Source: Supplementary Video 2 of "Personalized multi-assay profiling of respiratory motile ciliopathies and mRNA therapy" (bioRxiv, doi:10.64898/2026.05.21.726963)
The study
The authors grow nasal brushing cells from healthy people and people with primary ciliary dyskinesia into cultures enriched for ciliated cells, using Notch and BMP pathway inhibitors and a thin apical liquid layer. They measure cilia function in flat cultures and in organoids.

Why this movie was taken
It accompanies the description of how the organoids are made. Differentiated flat cultures are broken into fragments and kept on an orbital shaker without extracellular matrix; for the assay, organoids are then embedded in Matrigel. The movie is a single panel that appears to be transmitted-light (bright-field) imaging of one organoid, in grey, with no fluorescent marker and no labels. The file has 100 frames of 1024 by 1024 pixels. The caption gives only the video number; donor, health status, any treatment, whether this organoid is in Matrigel, frame interval and scale are not stated.

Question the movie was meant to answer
How is the epithelium of such an organoid oriented, and what, if anything, moves at its surface or as a whole during the recording?

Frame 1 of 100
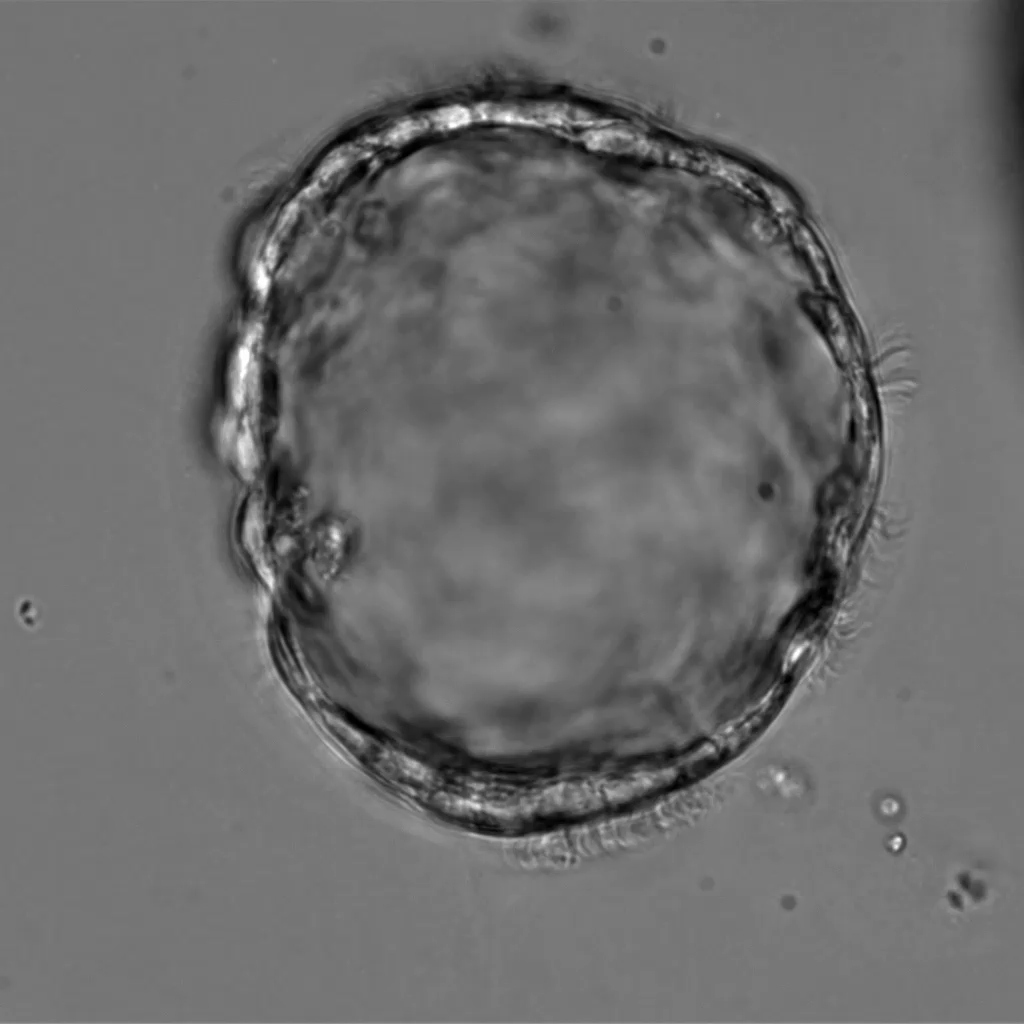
This organoid is a closed, hollow shell of nasal epithelium turned apical side out: tufts of cilia project from its outer surface into the surrounding medium, so the basal side presumably faces the enclosed cavity. In the nose, each multiciliated cell carries a couple of hundred motile cilia, whose dynein motors slide axonemal microtubules to bend the cilia many times a second and move mucus. Fragments shaken without matrix probably close up with their apical faces outward because no external matrix anchors their basal side. From work on similar airway spheroids, sodium absorption from the outer, apical face draws water inward, which could explain the large lumen and thin, stretched wall here.

The wall appears continuous, thicker in some arcs and nearly flat in others. Cilia are clearest as a dense row along the lower wall and as separate tufts on the right, with fainter fringes at the top; bare-looking stretches may hold non-ciliated cells or cilia outside the focal plane. A small rounded clump against the inner left wall is probably shed or dying cells. The curved cilia resemble shafts caught mid-stroke, but one frame cannot establish beating. The coming frames test whether they beat, and whether their thrust turns the organoid or the gel, if present, holds it still.

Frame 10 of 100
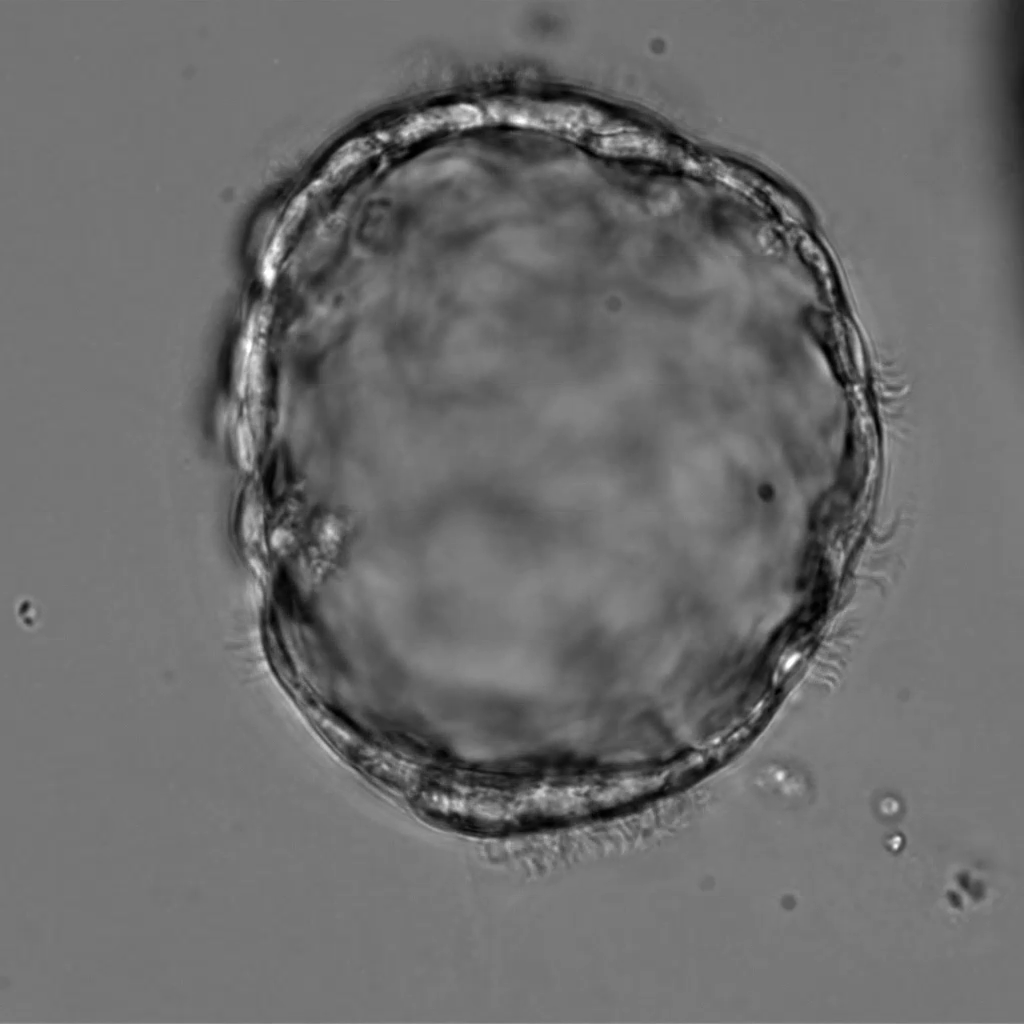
The cilia are beating, and the whole shell has begun to turn. Successive frames follow the right-hand tuft through much of one stroke: long cilia stand out from the wall, then curl into hooks whose tips trail counterclockwise, as expected of dynein-driven bending. The frames are therefore closely spaced relative to a beat, although without a frame interval its frequency in hertz cannot be read.

The epithelium shifts clockwise by about two degrees, and it speeds up from under 0.1 to nearly 0.5 degrees per frame, so the net ciliary torque is not constant. Wall cells at the top move right, the right-hand tuft and the wall cells near it slide down, and the bright cell at lower right moves on around the arc. Nearby debris stays nearly put, ruling out stage drift. Cilia newly visible at lower left, and changing wall contours, suggest the shell is also rolling through the focal plane, so its axis is probably tilted.

Outward cilia pushing fluid predominantly counterclockwise would produce this turn by reaction, implying some shared beat direction among patches. Any surrounding gel is not gripping the surface; stationary debris beside beating cilia may be gel-held or settled.

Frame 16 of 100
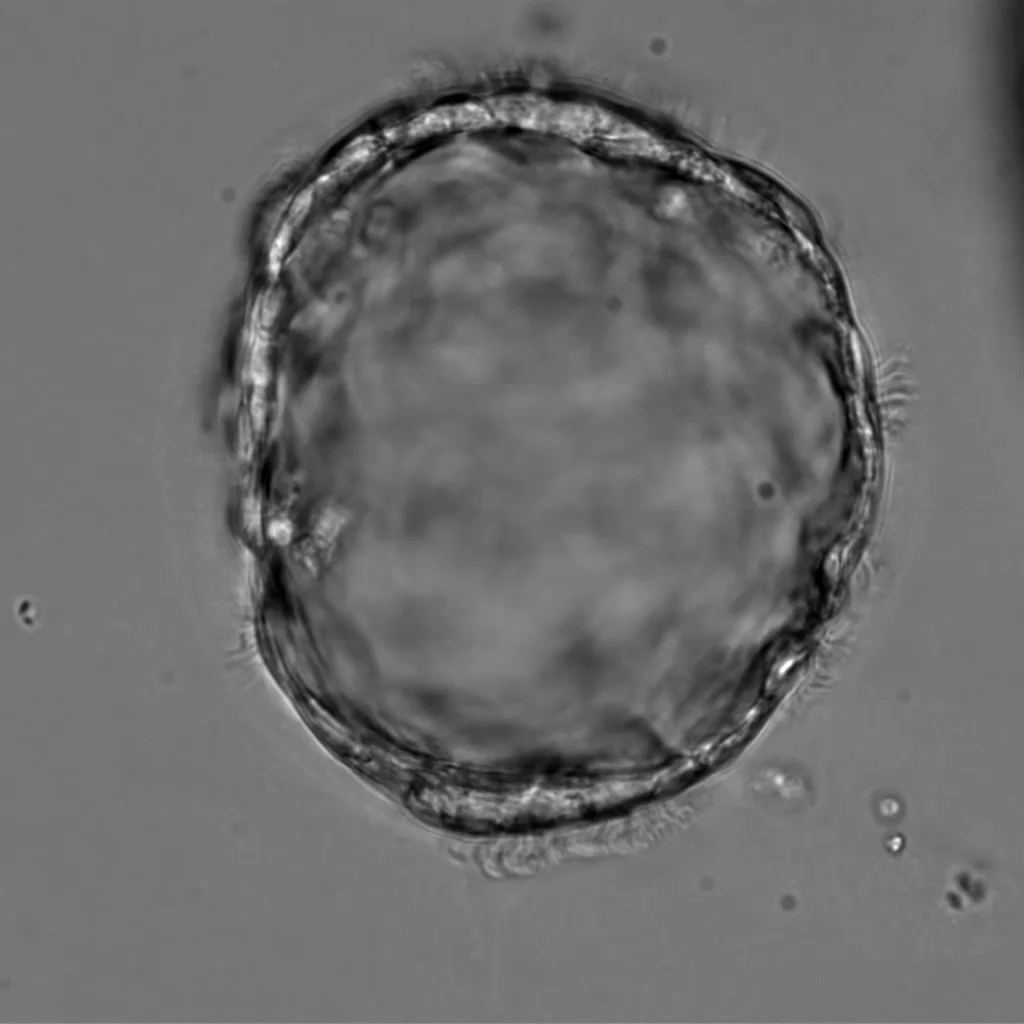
The organoid's turn now brakes almost to a halt while its cilia keep beating, so the drive comes in pulses. The shell adds about 1.6 degrees clockwise, nearly all of it early: its rate falls from over 0.4 degrees per frame to about zero by frame 16. In fluid this viscous a shell of this size should coast hardly at all, so the halt probably means that the patches' instantaneous thrusts nearly cancel. The left wall creeps up, the ring-shaped cell at upper left shifts slightly right, and the bright cell at lower right advances a little.

The hooked cilia at lower right bend down against the wall over a few frames and become hard to see. Folding close to the surface is what a recovery stroke does, and it explains their fading better than loss of cilia or roll alone. The upper right-hand tuft meanwhile changes from curled to straighter.

Roll also continues: a faint fringe appears at upper right and new wall outlines sharpen inside the left edge. The clump at the left wall rises only slightly, roughly with its neighbouring cells, so it may adhere to the basal face.

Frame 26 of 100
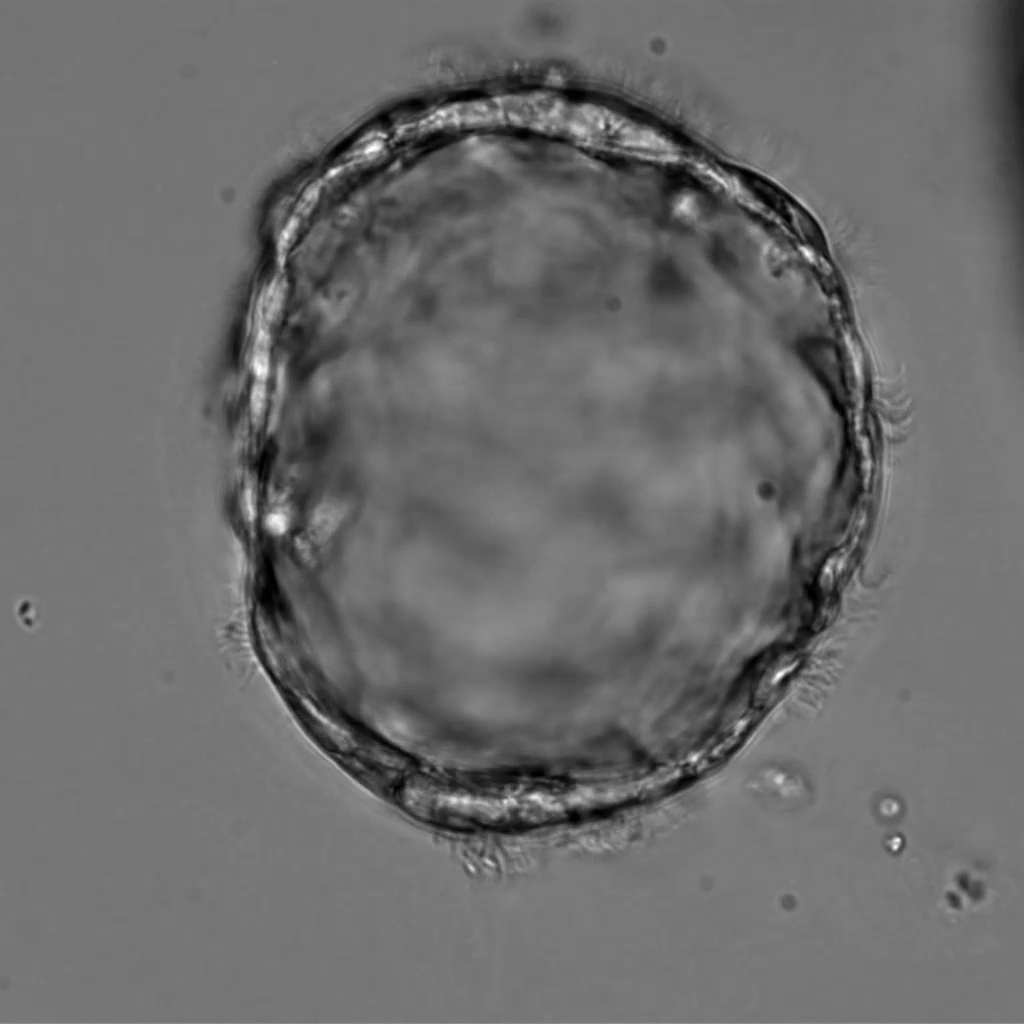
The organoid starts turning again, adding about two degrees clockwise in a second pulse: it is nearly stationary at frames 16 to 18, then reaches about 0.4 degrees per frame by frames 24 to 26. Cells around the whole circumference take part: the bright rounded cell on the left wall rises, the bright spot inside the upper right moves rightward and down, the right-hand tuft slides down, and the angular edge of the thick lower wall moves left. Because neighbouring cells hold their spacing, whole-body rotation explains this better than cells migrating within the epithelium. The clump rises in step with the left wall, strengthening the case that it is attached rather than floating free in the lumen.

The pulse repeats with the beat. At lower right, cilia rise off the wall as an extended arch that sweeps counterclockwise, then return close to the surface as hooks; the hooks seen at frame 10 have re-formed by frames 25 and 26. One cycle therefore takes about 16 frames, close to the spacing of the two fast phases. An extended counterclockwise sweep and a hooked clockwise return read as effective and recovery strokes, and their reaction would turn the shell clockwise.

Some roll continues: the ring-shaped cell at upper left blurs away.

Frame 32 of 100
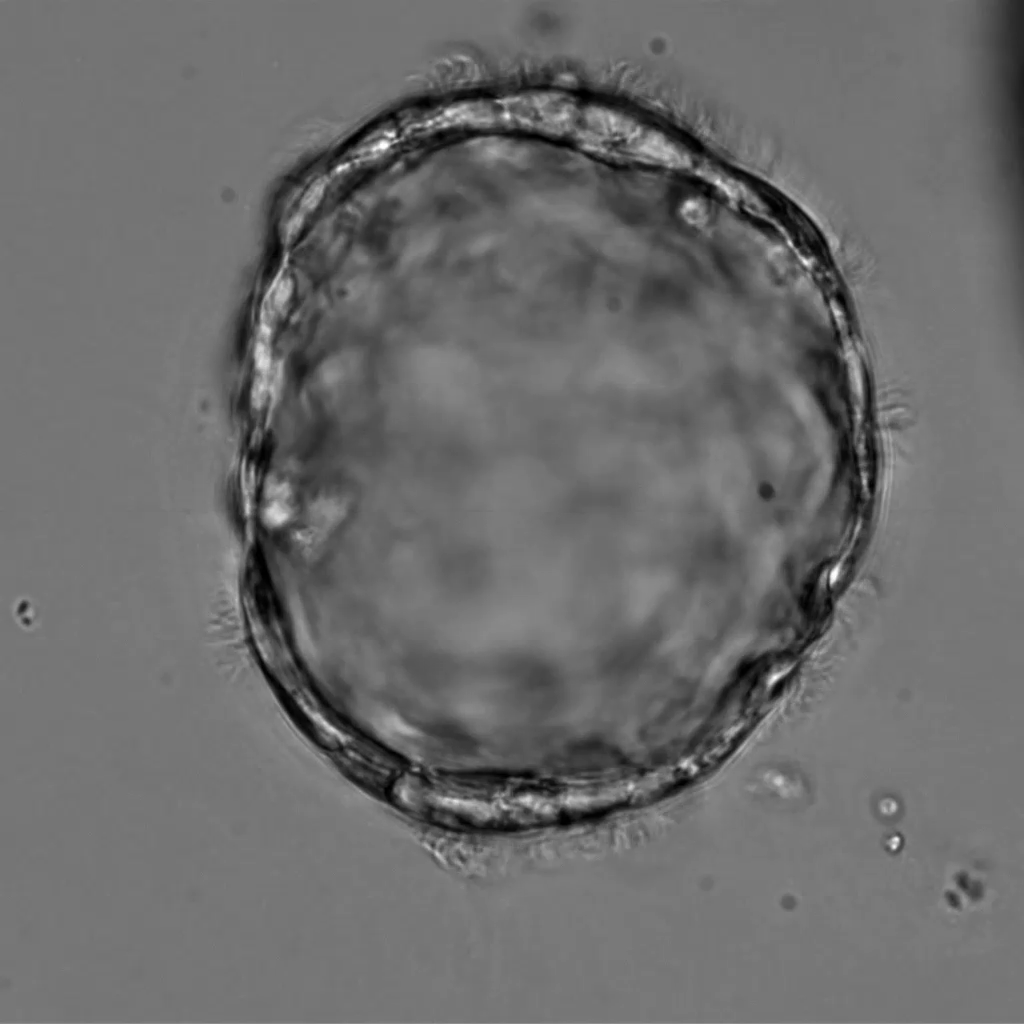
The organoid slows to a near-stop again after turning about 1.6 degrees clockwise, while rolling brings more of its ciliated surface into focus. The bright cell and clump at the left wall rise together, the bright cell inside the upper right moves right and down, and the right-hand tuft slides slightly down. Its second pause comes about 16 frames after the first, as expected if the shell is driven beat by beat.

The right-hand tuft shows the working half of that beat: its hooks flatten toward the wall, then one group stands up straight and sweeps counterclockwise between about frames 28 and 32. The hooked cilium at lower right folds down and fades in the same frames, so it is in recovery rather than leaving focus. The tufts are thus out of step with each other, and the shell feels only their sum.

At the top, curled cilia and a longer fringe sharpen where only faint cilia showed before. Some bare-looking epithelium was therefore probably ciliated but out of focus, so ciliated cells are spread more widely than one section suggests.

The lower-left wall bulges slightly more, and the lower-right indentation looks deeper. With wall cells turning together, these contours more likely reveal a new section through an uneven shell than contraction or lumen collapse.

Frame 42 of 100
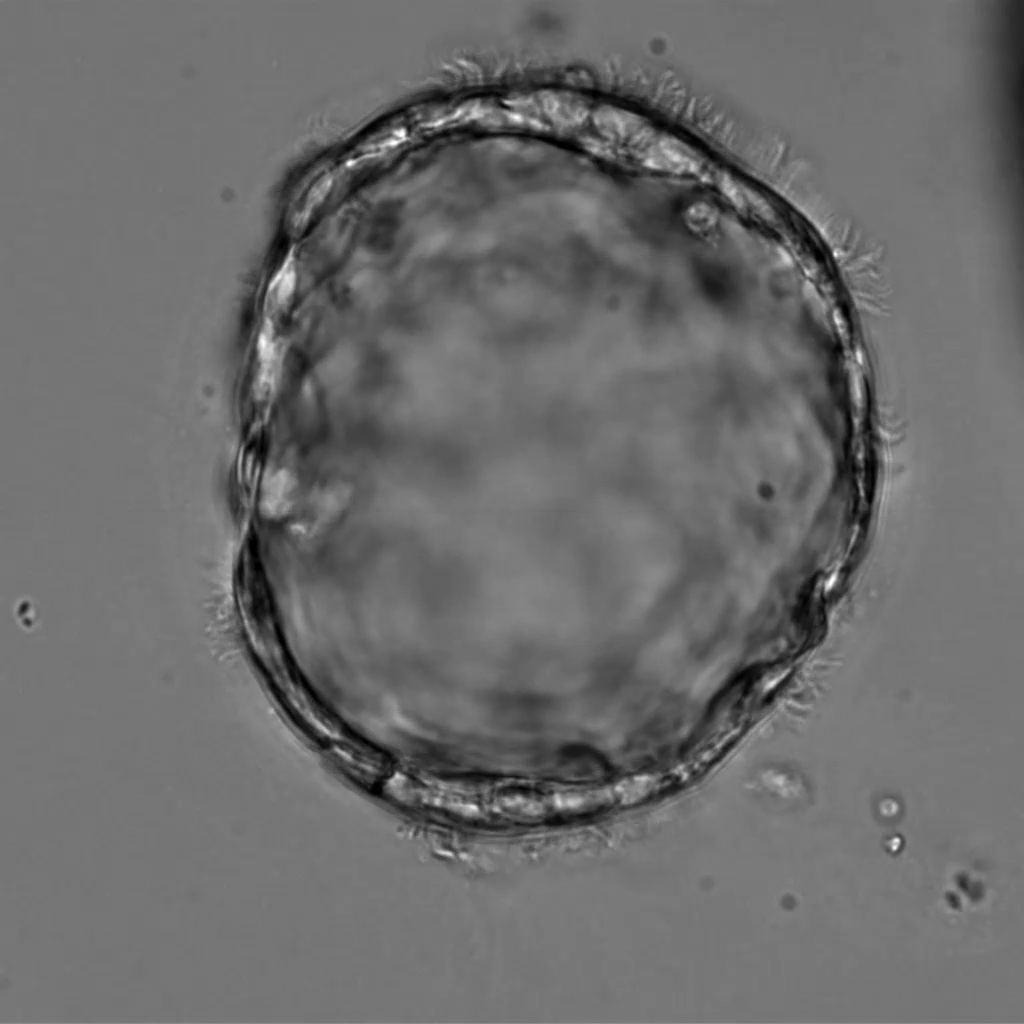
The cilia drive a third pulse, turning the shell about 1.7 degrees clockwise from a near-stop to roughly 0.3 degrees per frame, and roll brings a broad ciliated stretch at the upper right into focus. Individual cilia sharpen in several neighbouring tufts there, most clearly in a splayed cluster below the upper-right shoulder, and they are seen in several stroke shapes without blurring again. Rolling explains that gain better than ciliogenesis, which in cultured airway cells takes days.

The fringe under the lower wall becomes flatter and more broken. Its cilia pass from upright to low, hooked shapes, so this is at least partly a stroke phase rather than loss to focus.

The left-wall clump rises with its neighbours, and the rounded cell inside the upper right moves right and down with its wall, now showing a clear rim. Both therefore seem attached to the basal side. At the top, a smooth dome on the outer face, between ciliated tufts, also comes into focus; it may be a non-ciliated cell or a bleb on the apical surface. A few small dark dots overlying the cavity do not turn; they are probably outside the shell or in the optics, so they say nothing about lumen fluid.

The lower-right fold looks deeper and a curved outline appears inside the lower wall, probably newly sectioned uneven epithelium, though slight local bending remains possible.

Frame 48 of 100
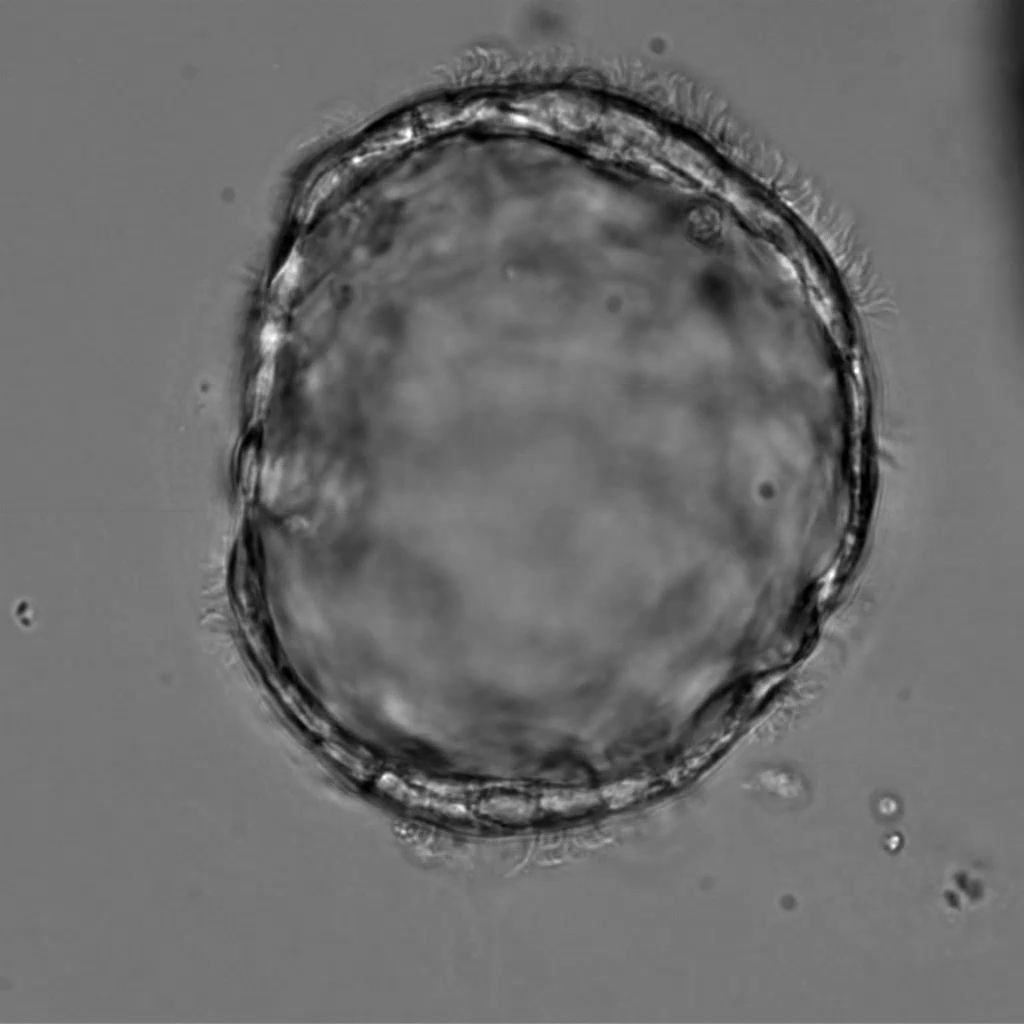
The cilia keep turning the shell clockwise by about 1.5 degrees, with a smaller slowdown than before, and its roll now shows the upper right to be almost continuously ciliated. The tufts there merge into a fringe running from the top to the right shoulder, so many neighbouring cells appear multiciliated. Adjacent cilia bend in similar curves, which suggests a shared beat direction locally; whether a metachronal wave runs along them is not clear. The weaker slowing would follow if the patches are drifting out of step, so that their thrusts no longer dip together.

Beneath the lower wall, cilia that lay low and hooked now stand out long and extended, so they were in another stroke phase rather than missing. The small tuft on the right slides down and fades. An elongated cell in the lower wall moves left and gains a sharper outline.

The clump inside the left wall rises slightly and blurs, more likely passing out of focus with its attached wall than breaking up. The lower-right fold now looks softer, supporting an uneven shell seen in changing section over progressive contraction or collapse.

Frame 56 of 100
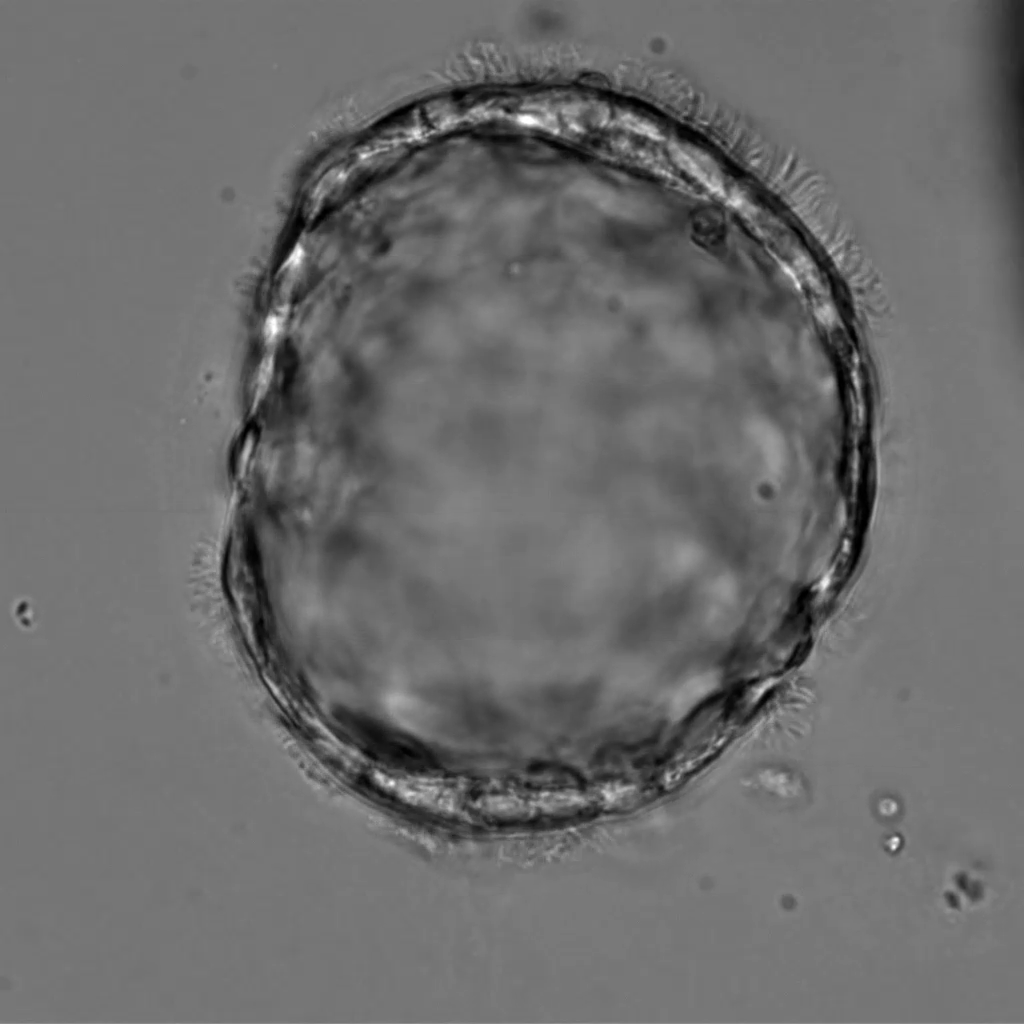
The ciliated shell turns clockwise by about 1.4 degrees, slowest near frame 52 and then recovering, and keeps rolling through focus. Bright cells in the left wall climb, the bright spot in the top wall moves right, and the rounded cell inside the upper right moves right and slightly down with its wall. The clump inside the left wall fades further, more likely leaving focus than detaching.

The roll brings the first tips of a ciliary fringe into view at lower left, while the small tuft on the right nearly disappears. Beside the lower-right fold a tuft spreads into a fan, and upper-right cilia change from curved to straighter, more separated shapes; both are stroke phases of beating cilia.

A small speck outside the left wall holds still while the shell is slow and climbs when it speeds up, by about as much as the adjacent cells overall, although more distant debris stays nearly still. Mucus may tether it, or dragged fluid may carry it. It therefore gives no sign here of counterclockwise flow along the left wall, whatever the tufts on the right are doing.

